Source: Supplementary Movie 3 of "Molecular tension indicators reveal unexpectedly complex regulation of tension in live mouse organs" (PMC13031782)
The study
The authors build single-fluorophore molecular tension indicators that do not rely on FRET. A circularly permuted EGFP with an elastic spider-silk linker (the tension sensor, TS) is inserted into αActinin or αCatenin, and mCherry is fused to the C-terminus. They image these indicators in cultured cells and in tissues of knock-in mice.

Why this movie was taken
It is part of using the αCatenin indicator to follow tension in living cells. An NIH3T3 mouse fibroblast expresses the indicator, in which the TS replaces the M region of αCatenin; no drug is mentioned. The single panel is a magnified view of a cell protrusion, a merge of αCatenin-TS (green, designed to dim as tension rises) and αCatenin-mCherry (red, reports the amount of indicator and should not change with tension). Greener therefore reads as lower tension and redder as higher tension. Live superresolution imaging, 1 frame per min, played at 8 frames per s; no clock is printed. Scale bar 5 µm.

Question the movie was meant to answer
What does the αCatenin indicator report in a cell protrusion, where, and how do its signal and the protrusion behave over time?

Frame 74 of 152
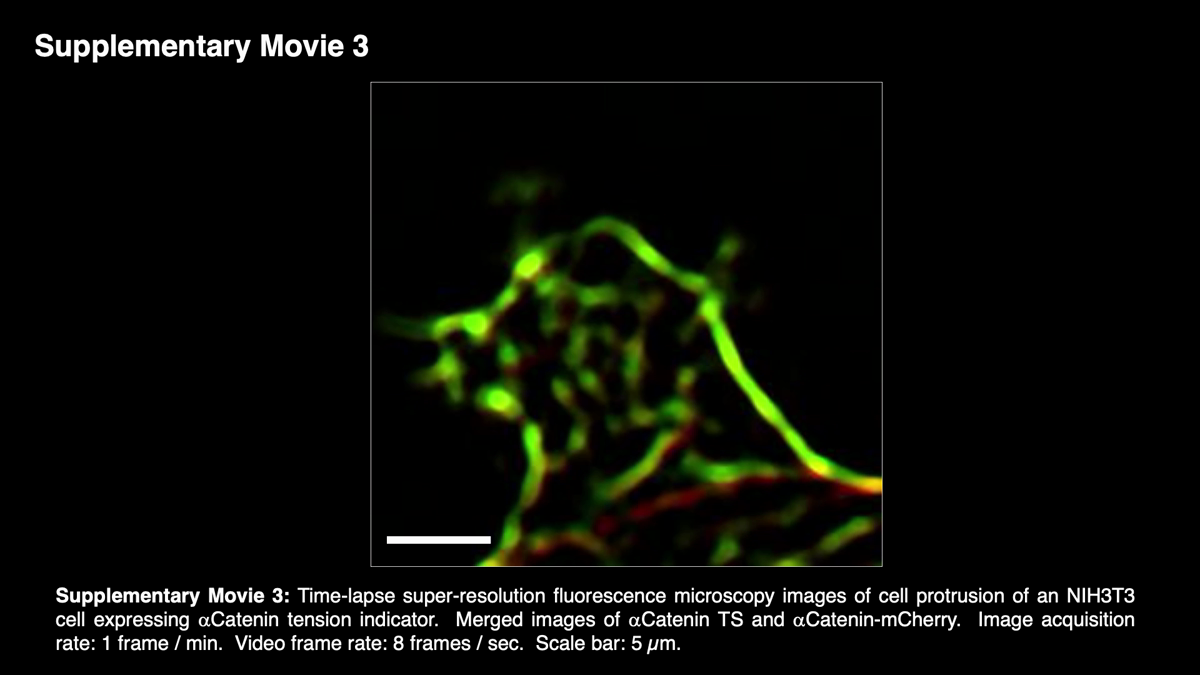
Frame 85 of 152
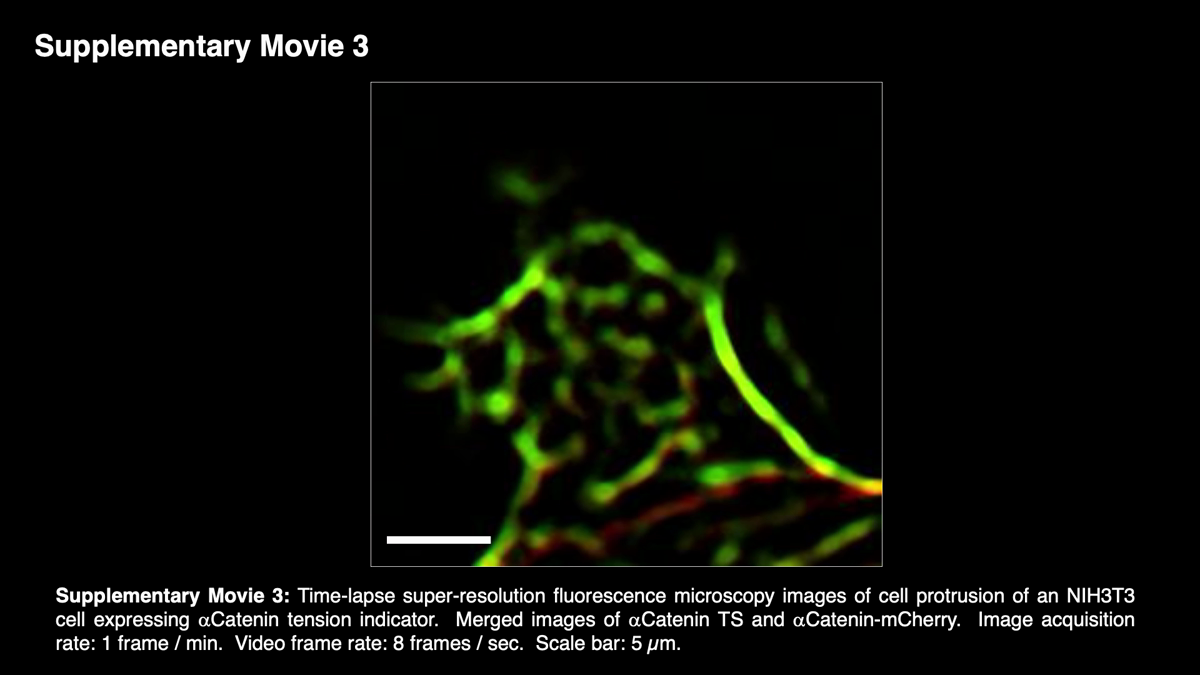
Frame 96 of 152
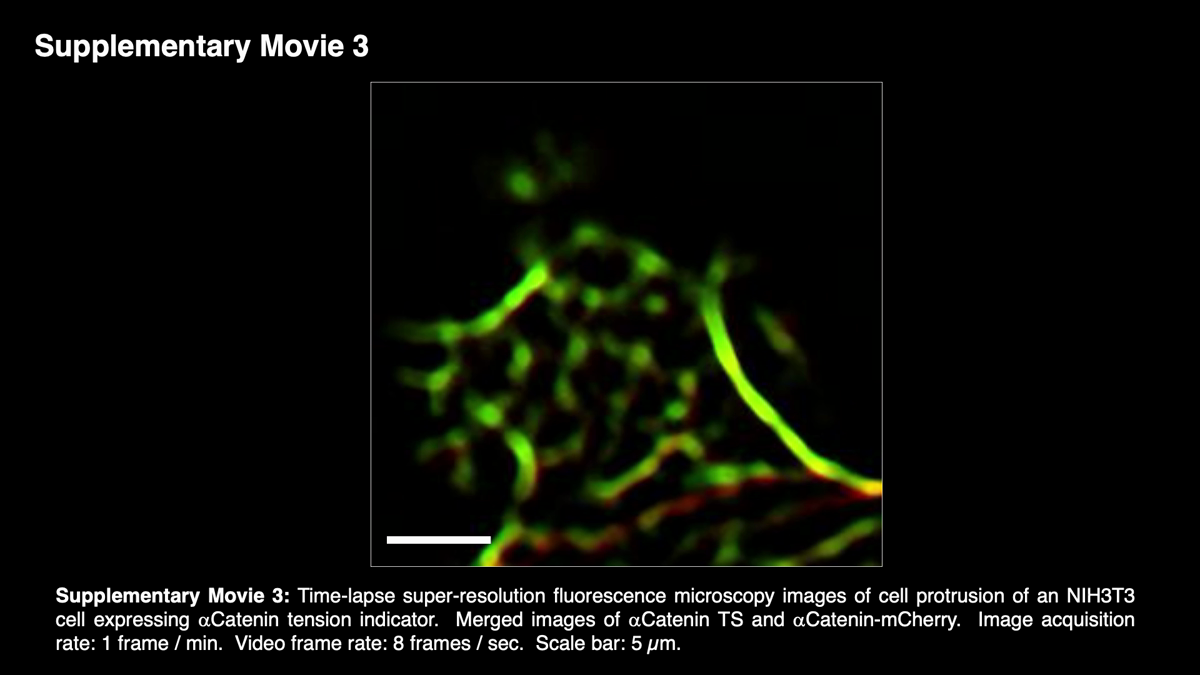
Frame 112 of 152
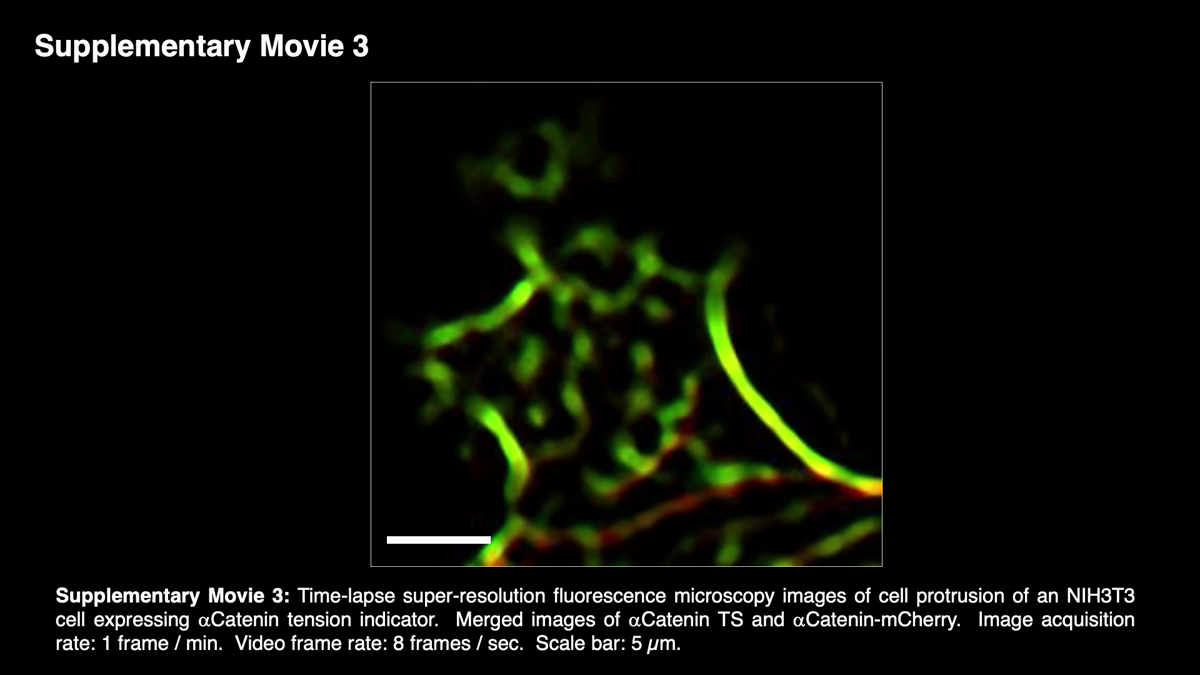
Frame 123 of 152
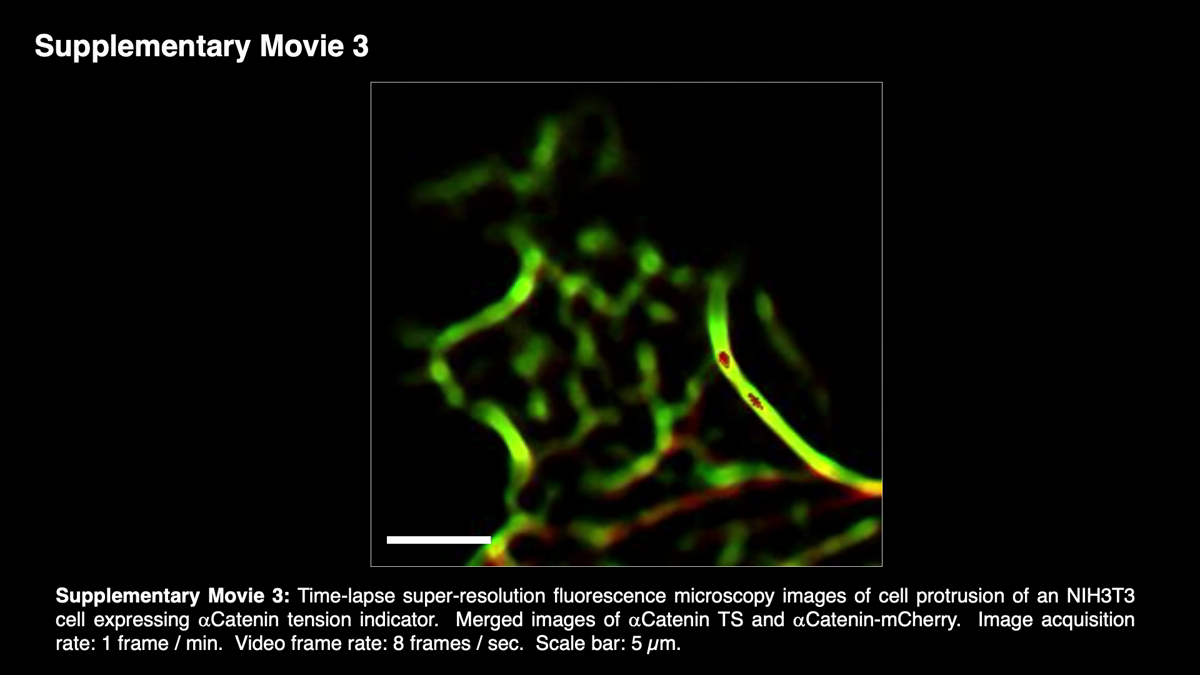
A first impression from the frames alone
The cable loses most of its mCherry excess while the protrusion's edges become bright concave arcs. Frames: the cable's middle is almost mCherry-only around frames 63-79. It then gains TS patchily to frame 129 while its mCherry stays visible; only the stretch nearest the long strut stays strongly mCherry-rich. Over the same period the long strut bows and brightens. Inference: αCatenin on the cable unloads, perhaps as contractile load passes to the new edge arcs. Alternatives: the cable drifts inward by about 1 µm and may change focal height, so a different axial focus in the two channels could produce the same ratio change; TS-rich material could also join the cable.

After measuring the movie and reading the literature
A red-only strand partly regains its green
In one strand of one fibroblast, a tension sensor's green signal dipped and then partly came back in patches over about 14 minutes, and the movie cannot tell whether the pull on the strand fell or whether focus, image processing or new material changed the colour.

The deciding tests are missing: the file offers no conventional-image ratio, z-stack or tension-blind αCatenin, and the proposed load transfer came out against. What follows rests on one strand in one cell; it did not recur in the one comparable movie.

At the base of this fibroblast's protrusion runs a strand carrying the indicator's mCherry but little of its green tension sensor. The first reader saw it lose its red excess and suggested that load passed to the edge arcs.

The colour change is real. Across 28 distinct images, the green/red ratio starts near 0.34, sinks to about 0.20 in minutes 9-13 and reaches about 0.53 in minutes 23-27. From minute 13, mean green rises fourfold while mean mCherry is kept. Correcting the channel offset leaves the trend, and late green lies on the red ridge. Panel and neighbours drift by only 4-14%.

It is also less than claimed. Single images are noisy, recovery follows an earlier dip and is confined to patches, local mCherry varies, an adjoining stretch becomes redder, and the strand stays far redder than its surroundings.

Tension remains untested as the cause. The sensor dims about fourfold at most on single molecules (Fig. 1K), yet the strand at its minimum lies nine- to elevenfold below other structures, so something else contributes. These are SRRF images, and the authors' later protocol accepts such ratios only after a check against conventional images. The strand moves half a micrometre, channel offsets differ within the panel, and green material joins its left end. In favour of tension, the recovery itself is within sensor range, and other dim structures in the protrusion do not behave this way.

The hand-over fares worst. The long strut brightened while the strand was reddening, most bowing came after recovery began, and image-to-image changes are uncorrelated despite a shared late trend. Strut green is clipped.

In Movie 4, the same cell's margin, another red-only strand fades without recovery and the main cable keeps its ratio.

The paper shows this panel in Fig. 3H but plots only the long strut and the margin, concluding that αCatenin tension is relatively constant. Bundle remodelling itself is known. What is left as new is a local ratio change of undetermined, probably mixed cause: worth a check, but not evidence of load transfer.

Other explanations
1. Unloading of αCatenin on the cable, about 25%. For: mean mCherry kept, local, direction as designed, αCat-EGFP control flat to blebbistatin. Against: extreme ratio exceeds sensor range; patchy, with an adjoining segment going the other way; no tension-blind control in a protrusion; no repeat (0 of 1).
2. Load hand-over to edge arcs, about 5% (subset of 1). For: late shared trend (rho 0.67 with strut mCherry, 0.67 with sagitta, 15 images). Against: image-to-image changes uncorrelated (late rho 0.13 and 0.01; all images 0.27 and -0.23); strut brightened while the cable reddened; bowing mostly after minute 22, about 8 minutes after recovery began. mCherry brightness is not tension; strut green is clipped.
3. Height/focus with SRRF nonlinearity, about 27%. For: strand moves about 0.5 µm; local red-green offsets range from 0.1 to 2.9 px across the panel against about 0.15 px in Movie 4; authors admit less precise z stabilisation on this microscope. Against: red stays sharp and lower strands are steady after minute 9. Untested: no z-stack.
4. TS-rich material joining the strand, about 30%. For: junction blob and patch at x 645. Against: the x 645-665 patch grows in place, with no incoming strand seen.
5. Exchange of green-dead or cleaved αCatenin-C-mCherry, about 5%: a persistently red-only strand in Movie 4 would fit; no test.
6. Bleaching, global display drift or fixed misregistration: rejected as main cause, though they may add 4-14%.

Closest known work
Nearest opened: PMC13031782, same cell and sensor; reports spatial contrast and constancy over time. Left as new: a single strand whose ratio dips and recovers.
PMC13652716 (opened): authors' protocol for the same sensor and movies; warns about SRRF ratios; no mention of this strand in the passages read.
PMC4714978 (opened in passages): arcs fuse into contractile bundles and bundles without tension are disassembled; same kind of remodelling, no αCatenin or molecular tension readout.
PMC11083118 (opened in passages): αCatenin at leading edges of migrating cells; location only.
PMC8391736 (abstract only): invaginated actin arcs and myosin II isoforms; no αCatenin sensor.
PMC4352062 (abstract only): different tension in different bundles of a cell, by traction force.

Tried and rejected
The first ridge trace ran to the panel border and was discarded; redone in correct coordinates. Rejected as main cause: mCherry bleaching (mean red rises with green), global green gain (4-14% against 2.7-fold), fixed channel shift, late spill-over from the flank-strut foot, repeated frames (28 unique images used). Load transfer was tested and came out against. Across all images the cable's changes also correlate negatively with the panel's (rho -0.43, p 0.03) and the lower strand's (rho -0.44, p 0.02), which is unexplained. Six searches gave arc, αCatenin and SRRF papers, none with this event; this is not an exhaustive search.

